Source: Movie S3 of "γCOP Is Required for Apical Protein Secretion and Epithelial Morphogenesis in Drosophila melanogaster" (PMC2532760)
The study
The authors made mutations in the Drosophila gene γCOP, which encodes a subunit of the COPI coatomer, a coat complex for small vesicles in membrane traffic. They film the tracheal system, a network of epithelial tubes that forms without cell division through cell shape changes and rearrangements, in living embryos of different genotypes.

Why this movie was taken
It is one of a set comparing γCOP mutants with mutants given various transgenes. This embryo is homozygous for the null allele γCOP10 and carries a γCOP cDNA (UASp-γCOP) driven only in tracheal cells by btl-Gal4. The same driver expresses αCat-GFP (α-Catenin fused to GFP), shown in grey, which marks the tracheal cells. Single panel, whole embryo, anterior left, dorsal up. Each frame is a projection of confocal sections 1 µm apart, taken every 2 min; 141 frames, so about 4.7 h if every time point is kept. No clock or scale bar.

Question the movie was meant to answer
How do the tracheal system and the rest of the embryo develop when γCOP is supplied only in tracheal cells of a γCOP mutant?

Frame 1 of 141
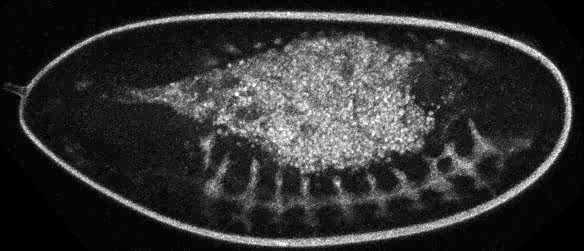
The tracheal system is a branched epithelial network that will carry air to the larval tissues. Each segmental placode invaginates, and its cells then migrate, change shape and exchange neighbours without dividing. Neighbouring units fuse into the dorsal trunk while dorsal branches climb toward the midline. Lumen growth also depends on apical membrane and secretion. COPI supports this by returning proteins and membrane from Golgi to ER, which keeps the secretory pathway working. Here only tracheal cells receive γCOP from the transgene; other tissues must rely on whatever maternal product remains. The experiment therefore asks which defects arise within tracheal cells and which come from their surroundings.

The embryo is probably around stage 13–14, after germ band retraction and before dorsal closure is complete, since yolk still fills a broad dorsal region (the yolk and eggshell glow is autofluorescence). αCat-GFP reveals about ten segmental units, joined or nearly joined along a longitudinal strand that is probably the forming dorsal trunk. Short dorsal branches rise from it toward the yolk, and other branches descend ventrally. Invagination and primary branching have thus already occurred, perhaps helped by maternal γCOP. Lumen width cannot be judged at this resolution.

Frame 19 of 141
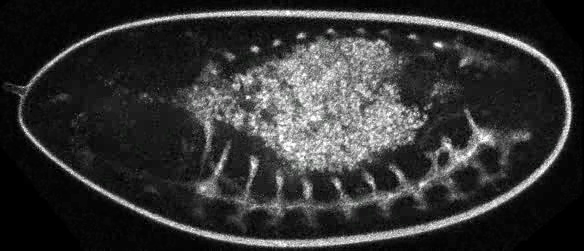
Over these roughly 36 minutes, the tracheal cells turn a chain of segmental units into one tube while remodelling their side branches. The dorsal trunk narrows from a broad, diffuse band to a sharper, almost unbroken αCat-GFP strand, consistent with fusion between neighbours and adherens junctions concentrating along the forming tube, though reporter build-up or focus could contribute. The two most anterior dorsal branches lengthen and thin, probably because stalk cells shift from side-by-side to end-to-end while tip cells pull; the middle branches extend little but keep prominent tips. Branching is therefore proceeding in tracheal cells supplied with γCOP, although maternal product may still contribute.

The yolk's anterior taper draws back, perhaps as dorsal closure or midgut enclosure advances. The dots beyond the yolk are probably tips of the opposite side's dorsal branches, now brighter, so the view is more dorsolateral than strictly lateral. The two rows remain far apart, so they have not met at the midline.

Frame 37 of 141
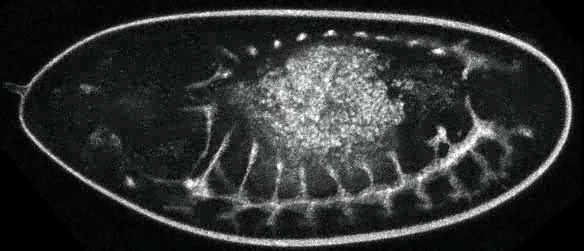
The lateral tissues are converging on the dorsal midline and carrying the tracheal branches with them, fastest at the two ends. The exposed yolk rounds up and draws in, while a dim haze spreads over its near margin. Advancing epidermis or midgut wall probably screens it, so these γCOP-lacking tissues still move, presumably on maternal product.

The posteriormost dorsal branches of the two sides extend from opposing trunks until only a small gap separates them. The most anterior pair turns forward, with tips running roughly parallel beside the midline, probably as cerebral branches. The middle dorsal branches now lengthen too, but remain far apart across the yolk. This end-first order fits dorsal closure, although tip-cell migration must also contribute.

The dorsal trunk becomes brighter and more continuous posteriorly, while its anterior tip advances toward the head. One posterior dorsal branch keeps a loop at its base, possibly a misplaced connection between neighbouring branches or merely overlap in projection.

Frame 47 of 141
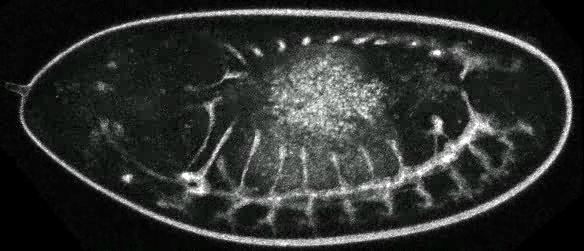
Lateral tissue keeps closing over the yolk. The fully exposed yolk shrinks steadily on all sides, while the dim, covered zone around the middle dorsal branches widens. Advancing epidermis, midgut wall or both probably screen the yolk, so tissues without the transgene are still moving.

The dorsal branches follow. The middle ones reach farther dorsally on thinner stalks with brighter, thicker tips, fitting tip cells pulling while stalk cells intercalate. The opposite side's anterior branches now show as short stalks rather than dots, and the foremost pair draws closer. At the posterior end the two sides still leave a small gap, so no midline fusion has occurred there. The earlier looped posterior branch now carries a compact tip, but its base is still doubled.

The posterior dorsal trunk becomes smoother and brighter. At the trunk's anterior junction, αCat-GFP resolves into a bright ring, possibly junctions around a tube opening or branches overlapping in projection; it does not establish a lumen.

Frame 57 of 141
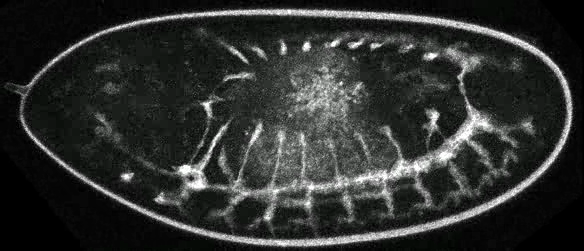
The posteriormost dorsal branches of the two sides now make the first visible contact across the midline. Their gap shrinks to a speck of αCat-GFP, then becomes a continuous thin strand linking opposing trunks, in the last few minutes of the interval. In wild-type embryos, specialised fusion cells build a new E-cadherin-rich adhesion site at such contacts and then join the tubes (PMC4832058). The strand fits that adhesion step but does not show an open tube, and overlap in projection remains possible.

The dorsal trunk and the middle dorsal branches climb together, the trunk covering more than half the distance that the branch tips do. Much of the rise is therefore carriage by closing tissue that lacks the transgene; in wild type the epidermis and trunk are coupled through a shared matrix (PMC13260368). The tips still gain on their bases and several stalks thin, so tip-cell migration and stalk intercalation probably continue in cells supplied with γCOP. Both middle rows remain far apart.

The bright yolk patch shrinks and dims sharply, so midgut wall, epidermis or both probably continue to cover it without the transgene, presumably on maternal product. The looped posterior branch keeps its doubled base and has not found a partner.

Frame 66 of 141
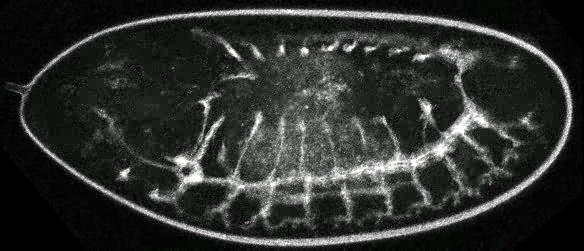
The lateral body wall and the tracheal cells are still moving dorsally together. The trunk again covers more than half of the distance climbed by the middle branch tips, so most of the climb remains carriage by surrounding tissue that lacks the transgene. The tips still gain some ground on their bases, at about the same pace as before, so their own migration and stalk intercalation probably continue; both rows remain well apart.

The posterior midline strand keeps its thin, continuous αCat-GFP link throughout, which favours stable adhesion over a passing overlap, though it has not visibly thickened or opened. The foremost anterior pair still has a gap. The two branches that leave the anterior end of the trunk, one thin with a forked tip and one thick and straight, now lie almost side by side. The compact tip of the looped branch draws out dorsally, while two legs still splay to the trunk.

Stretches of the posterior trunk now hint at two parallel edges with a dimmer centre, possibly junctions flanking a lumen, but noise prevents certainty. The central yolk patch shrinks and fades further, probably as covering tissue keeps closing over it.

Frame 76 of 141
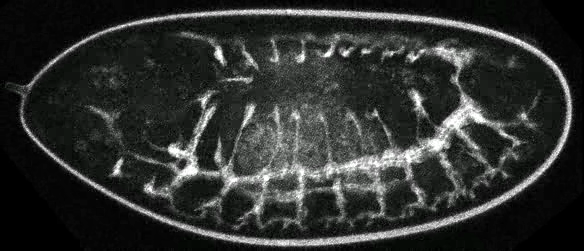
The two body walls keep converging dorsally, and the tracheal rows move with them. On the opposite side, several middle dorsal branches that were end-on dots now show stalks hanging from a faint trunk, so that flank has moved into view. On the near side, branch tips again climb somewhat more than their trunk bases, so slow active extension probably adds to carriage by tissue lacking the transgene. The middle rows remain well apart.

The two branches at the anterior end of the trunk slide over each other. The thin fork-tipped one, probably the cerebral branch, comes to lie along the thick straight one, probably the first dorsal branch, until only its tip stands clear. The double αCat-GFP outline they make is two branches superimposed or pressed together, not a lumen. The fork reaches toward the matching tip of the opposite side, a short bar beside the midline, and leaves only a small gap. The opposing first dorsal branches themselves are still well separated.

The posterior midline link holds but stays thin. Near the posterior end, a tracheal cell puts out a fine process.

The exposed central yolk patch is lost, while the yolk haze beneath the near branches gains a rounder anterior edge, probably because the midgut is enclosing it.

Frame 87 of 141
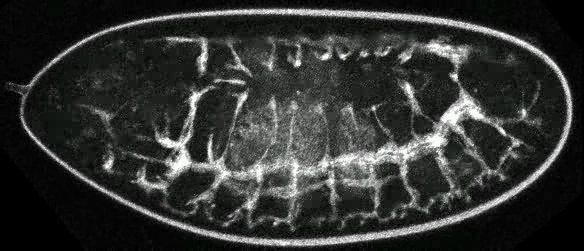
The anterior tracheal branches slide past one another near the dorsal midline, probably because they lie in different layers. The thick first dorsal branches of both sides shift toward the head and lengthen toward each other, while the forked tip of the thin branch, probably cerebral, extends backward until it almost touches the matching short bar of the opposite side. A likely cause is that dorsal epidermis carries the dorsal branches forward, possibly with head involution, while the deeper thin branches stay with the brain. The second pair of dorsal branches also converges, and each tip now forks, one arm pointing at its partner and one forward, as expected if a fusion cell and a terminal cell share the tip.

Cell shape change continues as well: a spike beside the trunk thins and lengthens, and nearby stubs send finger-like processes dorsally. The trunk and middle branch tips climb by similar small amounts, so carriage by tissue without the transgene dominates there. The posterior midline link persists, still thin, and the looped branch keeps both legs. Paired αCat-GFP edges are now plainer along stretches of the dorsal trunk, as if junctions flank a lumen; in the anterior branches, overlap prevents that reading.

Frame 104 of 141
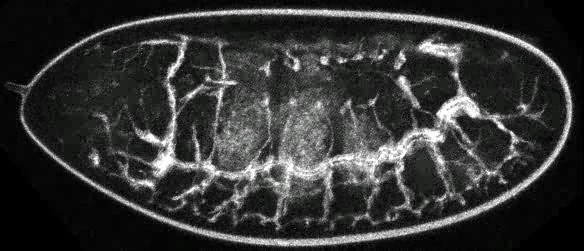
The two anterior pairs of dorsal branches now bridge the midline in sequence. The first pair closes its gap about 10 minutes into the interval, and the second touches a few minutes later, then straightens into one αCat-GFP strand. This fits new fusion-cell junctions in γCOP-supplied trachea, though overlap in projection remains possible and no open lumen is shown. The thin, probably cerebral, branch separates from the thick one as the thick one moves forward, so the point where they diverge slides toward the trunk. Its tip reaches the front end of the opposite side's short bar, so these two tips also seem to meet.

The midgut divides into distinct lobes as dark clefts deepen in the yolk haze, probably constrictions driven by visceral muscle. This transgene-free tissue therefore still undergoes morphogenesis, presumably on maternal product.

The dorsal trunk keeps its paired edges over long stretches and its course turns sinuous, consistent with a lumen and a lengthening tube, although gut movement may bend it. The trunk's dorsal climb stops. The opposite anterior branch sends out fine processes. Middle dorsal tips scarcely advance and remain unpaired, so their midline meeting lags behind both ends.

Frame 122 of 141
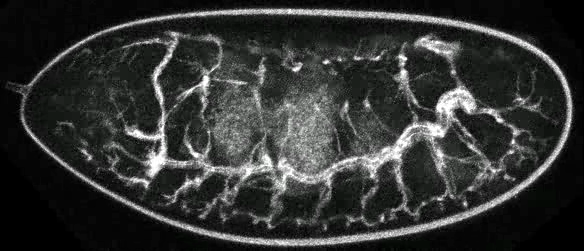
The tracheal cells are making new contacts, including one between neighbours. The second dorsal branch has a forward arm pointing at the place where the thin, probably cerebral, branch meets the opposite side's short bar. Its shaft now drifts forward to that place and stops there, while its midline end hardly moves, so the once-straight branch is drawn into a sharp kink. The αCat-GFP node at the meeting point brightens but stays almost still. The second branch has thus moved to the node, rather than the process pulling on a fixed branch. Crossing at different depths could explain the bright spot but not the bend, so the cells probably adhere, though gut movement or a forward pull by the epidermis may help. Lateral contacts between neighbouring dorsal branches are occasionally found in wild-type larvae too (PMC7056964).

Dorsal pairing spreads inward: the formerly looped posterior branch joins a stub from the opposite side late in the interval, and the third anterior pair nearly closes its gap. The central branches remain unpaired.

The dorsal trunk's posterior bend tightens into a hook and its paired edges move somewhat further apart, consistent with continued tube elongation and a widening lumen. The central midgut lobe broadens, so gut remodelling continues in tissue lacking the transgene.

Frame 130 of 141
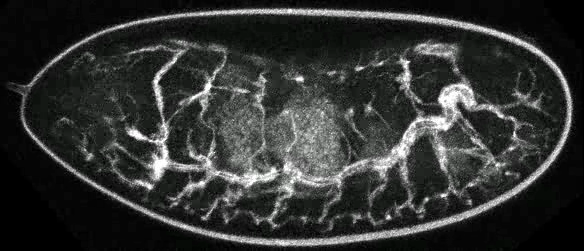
The dorsal body wall now sinks inward between the two ends, and the unpaired central tracheal branches sink with it. The hollow opens abruptly at the start of the interval: the opposite side's tips, almost still until then, drop fastest in the first six minutes and more slowly afterwards. At the same onset the ventral branches lurch backward and the posterior trunk shifts dorsally, so the whole trunk region deforms while the eggshell stays put. Such a sudden, decelerating fall suggests a loss of tension or a tear where dorsal closure is incomplete, or a gut or muscle contraction; the unlabelled epidermis cannot show which. The opposite row sinks faster than the near tips, so the two look closer in projection, but the central pairs make no contact.

The third anterior pair, however, now touches and forms a continuous strand, perhaps pushed together as the wall folds. The earlier anterior and posterior bridges hold. The thick anterior branch tilts backward above a sharper kink, as if its bridged end is being dragged. The node on the second branch persists, and the short bar beyond it now almost reaches the third branch.

The central midgut lobe loses height, while the trunk's posterior hook tightens slightly, its paired edges intact.

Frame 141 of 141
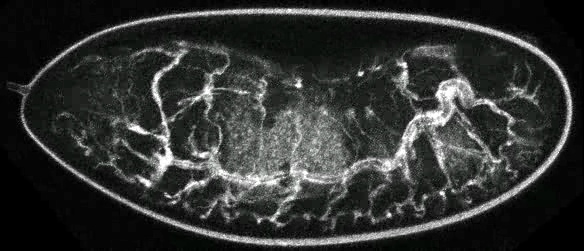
The body wall and gut are still deforming, and the tracheal tubes bend with them. The dorsal hollow deepens a little more, then nearly stops in the last minutes, and the central tips sink without pairing. The third anterior pair stays joined. The midgut lobes flatten and spread until the cleft between them narrows to a notch, so the earlier constriction partly relaxes, or the lobes are being pressed together.

The thick anterior branch bows as its base shifts backward, and the second branch curls near its midline end and buckles below its node, as though sinking tissue leaves them slack. The thin, probably cerebral, branch stays straight and thin up to the node, which holds, so the contact is stable and may be under tension. The short bar beyond still shows no clear junction with the third branch.

The posterior trunk steepens beneath its hook, its paired αCat-GFP edges intact. Trachea supplied with γCOP thus ends as a continuous, convoluted trunk, while central pairing fails where the dorsal wall sinks. This points to surrounding tissue that lacks the transgene: γCOP mutants are known to leave dorsal closure unfinished unless γCOP is supplied widely (PMC2276865).

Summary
The tracheal system builds a continuous tube network without cell division, through migration, shape change, neighbour exchange and fusion. At 0 min, about ten segmental units are joined or nearly joined, with short dorsal branches. By 92 min, αCat-GFP marks a continuous dorsal trunk. From 92 to 130 min the trunk and branch tips climb together, the trunk covering more than half the distance, so the closing body wall carries much of the movement and branch extension adds the rest. The posteriormost pair makes contact across the midline near 110 min, the first anterior pair near 183 min, the second near 190 min, another posterior branch near 240 min and the third anterior pair between about 250 and 258 min.

From about 130 min, paired αCat-GFP edges along the trunk suggest a lumen, and their spacing grows somewhat later. The trunk becomes sinuous and folds into a posterior hook. Meanwhile the yolk is enclosed and the midgut forms lobes. At about 244 min the dorsal wall abruptly starts to sink, fastest in the first six minutes; the central branches remain unpaired and the midgut lobes flatten.

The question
With γCOP supplied only to tracheal cells, the trachea forms a continuous trunk with extended branches, midline links and probably a lumen (frames 47, 87 and 122). In the companion movies of the set, the γCOP mutant shows a break in its trunk, and paired edges are rarely resolved there or in the mutant given pio. The genomic rescue has a continuous trunk with wider-spaced edges than here. This fits rescue of the trunk within tracheal cells, perhaps not to full diameter, though stage, view and reporter level differ between single embryos. The rest of the embryo, without the transgene, still converges dorsally and remodels its gut, presumably on maternal product, but then the dorsal wall sinks and the central branches stay unpaired (frames 130 and 141). The mutant also leaves central branches unpaired and sinks dorsally, whereas the genomic rescue pairs its branches by about 150 min and does not sink. Other γCOP alleles likewise fail dorsal closure, and ubiquitous γCOP corrects it (PMC2276865). The dorsal defect therefore probably lies in surrounding tissue. The epidermis and lumen are unlabelled here, so neither closure nor lumen opening is seen directly.

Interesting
1. A thin anterior branch, probably cerebral, lies over the first dorsal branch and then separates from it. The second dorsal branch later drifts forward to its tip and kinks there at a bright αCat-GFP node (frames 104–122). The branch itself is normal: the genomic rescue has it too, and there it crosses the second branch without so sharp a kink. The pio-expressing mutant shows a similar kink. I am fairly confident of the kink, less so of adhesion, since the branches may lie at different depths. Depth-resolved stacks, fusion- and terminal-cell markers, and laser-cutting the node would test it.

2. The posterior trunk folds into a hook while its paired edges persist (frames 104–141). The genomic rescue makes the same hook, so it is probably normal growth and not a defect. The waviness farther forward may be different: trunks become wavy when dorsal closure is delayed by other means (PMC13260368). Measuring centreline length and diameter in 3D, in rescued and wild-type embryos, would separate these.

3. Central pairing fails, and the dorsal wall then collapses suddenly. The abrupt, decelerating fall suggests a tear or loss of tension at an unclosed dorsal opening, but gut or muscle contraction could also do it; I am moderately confident that the surroundings are responsible. An epidermal and amnioserosa junction marker at shorter intervals, and γCOP supplied to epidermis as well as trachea, would test it.

